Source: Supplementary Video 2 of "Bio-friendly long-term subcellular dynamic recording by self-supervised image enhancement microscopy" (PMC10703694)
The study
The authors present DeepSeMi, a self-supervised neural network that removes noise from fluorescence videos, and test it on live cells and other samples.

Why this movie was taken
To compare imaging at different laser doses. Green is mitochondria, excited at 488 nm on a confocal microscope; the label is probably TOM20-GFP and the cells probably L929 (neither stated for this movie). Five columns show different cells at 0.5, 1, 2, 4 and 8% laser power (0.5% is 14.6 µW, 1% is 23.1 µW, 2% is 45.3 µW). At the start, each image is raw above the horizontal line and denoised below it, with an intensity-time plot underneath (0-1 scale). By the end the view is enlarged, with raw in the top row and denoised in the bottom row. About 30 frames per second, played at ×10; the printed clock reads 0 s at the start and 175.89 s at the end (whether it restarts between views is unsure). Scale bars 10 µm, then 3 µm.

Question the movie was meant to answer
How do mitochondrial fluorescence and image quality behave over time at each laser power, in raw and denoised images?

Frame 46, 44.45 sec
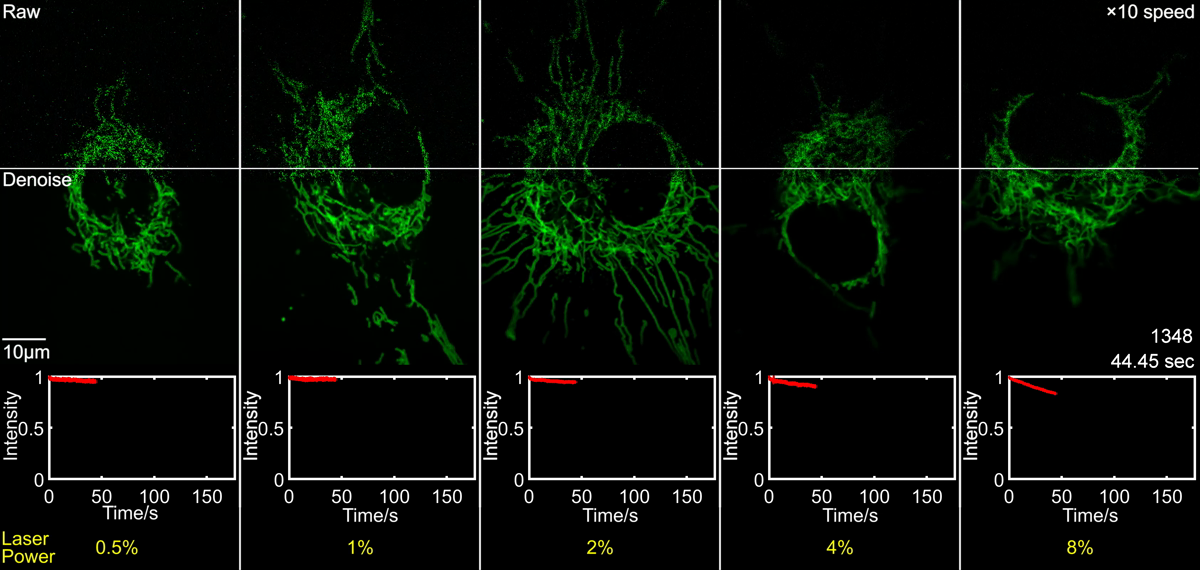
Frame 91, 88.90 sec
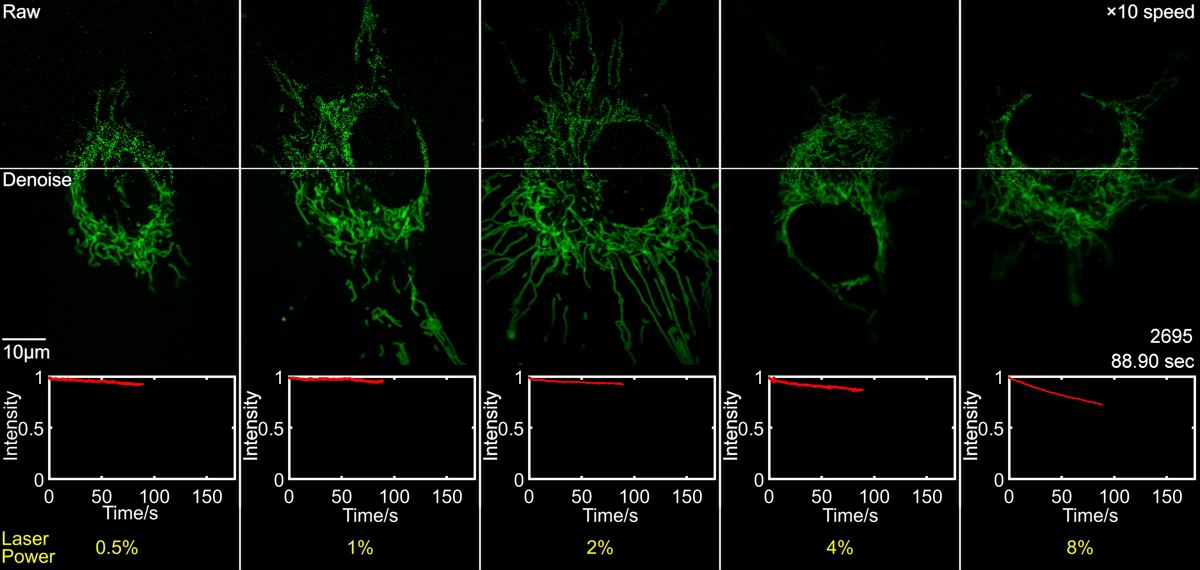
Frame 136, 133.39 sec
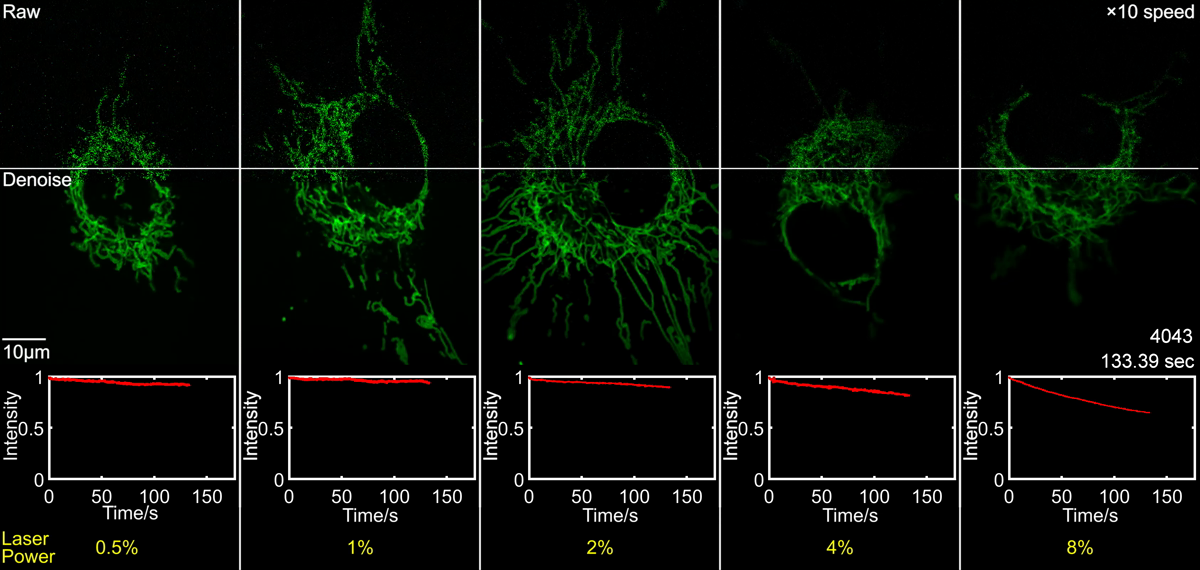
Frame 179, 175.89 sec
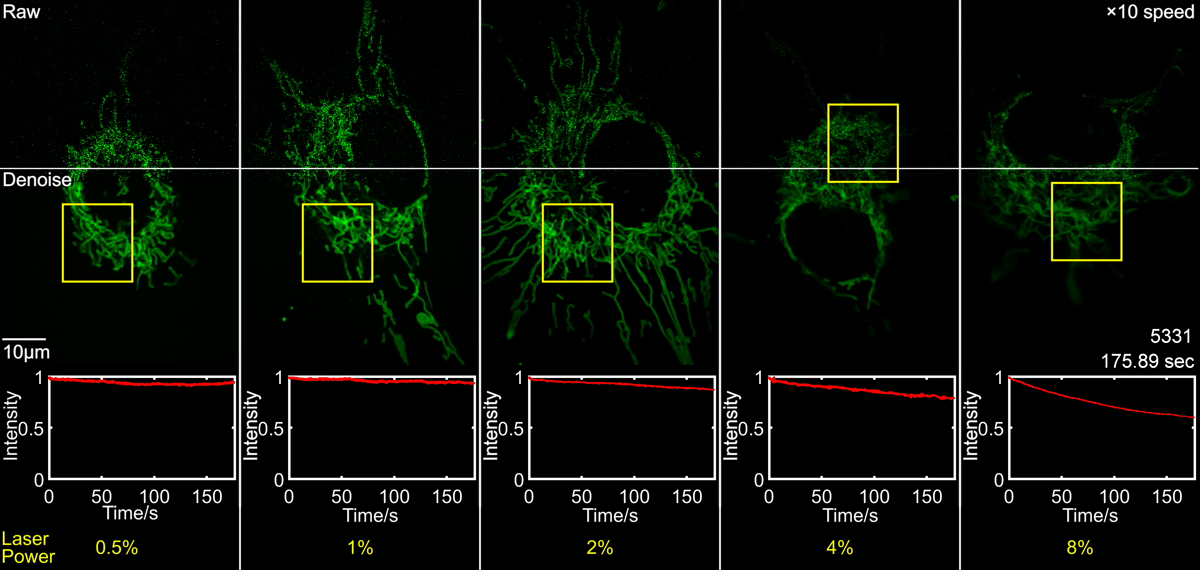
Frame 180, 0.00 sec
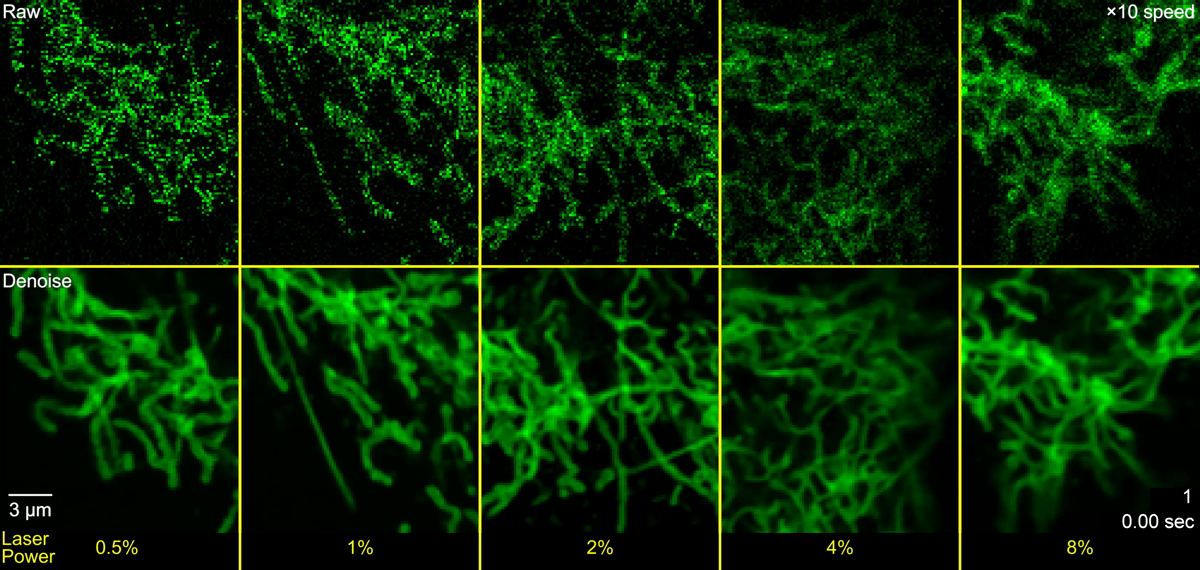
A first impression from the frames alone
A bundle of mitochondrial tubules winds into a compact coil that persists. Seen: the straight bundle present at 0 s throws out a small loop by about 56-62 s, becomes a knot by 89 s and a rounded body about 4 µm across by 120 s. That body is still there at 176 s, while the bundle beyond it thins to a few strands. An internal loop at intermediate times favours wound tubules over one swollen mitochondrion. Known: mitochondria form rings and donuts under stress, and motors can pile them up locally. Inference: gathering several tubules into one lasting ball at low dose, without general fragmentation, fits neither ordinary transport nor obvious phototoxicity. Possible causes are slack from a shortening extension, opposed motors, or a rotating or trapped organelle acting as a spool.

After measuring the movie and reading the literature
Mitochondrial bundle gathers into a looped ball
In one of five cells, a straight bundle of thread-like mitochondria in a long cell extension bent, looped and packed into a ball about 4 µm across in about a minute and stayed that way for the last minute of the movie; why it happened was not tested.

What could not be tested comes first. The movie has no membrane or microtubule label, no z-stack, no unilluminated control and no raw pixels of this site, and the tip of the extension is out of view. The cause is therefore inferred, and it rests on one event in one of five cells.

The event itself is clear in the denoised movie. In the 1% cell, a straight bundle of mitochondrial tubules bends from about 54 s, pushes out a loop at 62-76 s, forms a knot with an open loop by 82-106 s, and becomes a rounded body by about 120 s that is still there at 176 s. It measures about 4.2 x 3.2 µm at the end. The bundle beyond it loses over half its signal while the knot region gains about a third by 82 s. The most compact disc rises from 21% to 33% of the bundle's signal; the one comparison bundle, in the 2% cell, stays at 11-12%. Gaps inside the ball come and go in 8 of 11 sampled frames, unlike a nearby featureless wedge. Packed tubules fit this better than one swollen mitochondrion. "Winding" is not shown: rotation was at most 0.24 degrees per second.

The best explanation, at 45%, is slack. Two neighbouring structures moved toward the cell at about 1 µm/min, while the link just above the coil showed no net lengthwise motion until about 135 s, and a spot outside the cell stayed still. Several results count against it. The far bundle moved more slowly (0.40-0.47) than the coil region (about 0.67), so it was left behind rather than pushing. A smaller looped cluster in the same cell opened out instead. Regional signal was not conserved, and the ball itself lost about 14% of its signal late on. Motors pulling tubules into a snag, at 30%, fits the lagging far bundle at least as well. The first reader listed both; the claim that no ordinary process fits is too strong.

No ball was seen forming in five other movies, but only two could have shown a one-minute event. The passages and figures read in the source do not report it; Supplementary Figs. 28-31, which show this experiment, were not available. The nearest opened paper describes lassos and donuts of mitochondria forming within minutes. What remains new is several tubules gathering into one body, once.

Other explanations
1. Motors pulling or sliding tubules into or past a snagged point, about 30%. For: one tubule enters while others stay straight, the distal strands lag the coil, and tubules slide along the extension at frames 122-179. Against: nothing direct. Untested: needs motor inhibition.
2. Spool turned by a rotating organelle, under 5%. Flow rotation -0.03 to +0.24 degrees/s; winding 6 µm in a minute would need roughly 3-4. The method recovered a synthetic 5 degree turn as 4.7, but was not checked at the 10-degree steps that such a turn would give.
3. One swollen mitochondrion, about 5%. Against: visible loop, tubule entry, changing gaps. For: gaps nearly vanish in some frames.
4. Bundle tilting end-on or refocusing, about 5-10%. Against: lateral loop, distal loss matched in part by local gain. For: regional signal is not conserved. Needs z-stacks.
5. Denoiser artefact, under 5% for the ball, higher for its internal gaps. Against: smooth change over about 100 frames.
6. Light stress, 5-10% as a contributing cause. The rest of the network stays tubular and signal falls only 6-7% by frame 165; no unilluminated control.

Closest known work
Nearest paper opened: PMC12377718 (matching passages): tubular, lasso, donut and blob mitochondria, with live lasso formation within about a minute, linked to RHOA, ROCK and hypoxia. Same: tubules looping on a minute scale. Differs: loops formed by tip-to-middle fusion or from Y-shaped structures. Left as new: several bundled tubules gathering into one body about 4 µm across, seen once.
PMC10008531 (opened at matching passages): cytoskeletal networks bend mitochondria. Same: mechanical bending. Differs: no multi-tubule ball.
PMC3188504 (not opened, abstract start): loops and twisted tubules as mitochondrial subtypes.
PMC12056559 (not opened, abstract start): simulated pinned, motor-driven filaments; analogy only.
PMC6874589 (not opened, abstract start): clustered mitochondria in protrusions; not coils.
Ten title-and-abstract searches were tried; many returned off-topic papers, so failure to find a match is weak evidence of novelty.

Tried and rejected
Stage drift: rejected, fixed spot moved under 0.5 px. Brightening in place: rejected as sole cause, distal loss accompanies local gain, though the two do not balance. Rigid rotation: not detected. Compaction of any bundle: the one comparison bundle, in the 2% cell, shows none. Featureless swelling: gaps present in 8 of 11 frames, not in the wedge. Push from the far side: not supported, the far bundle lags the coil. Conversion to wound length: kept only as a rough figure, strand readings vary too much. A second forming ball in other movies: none found, but only 2 of 5 could have shown one.

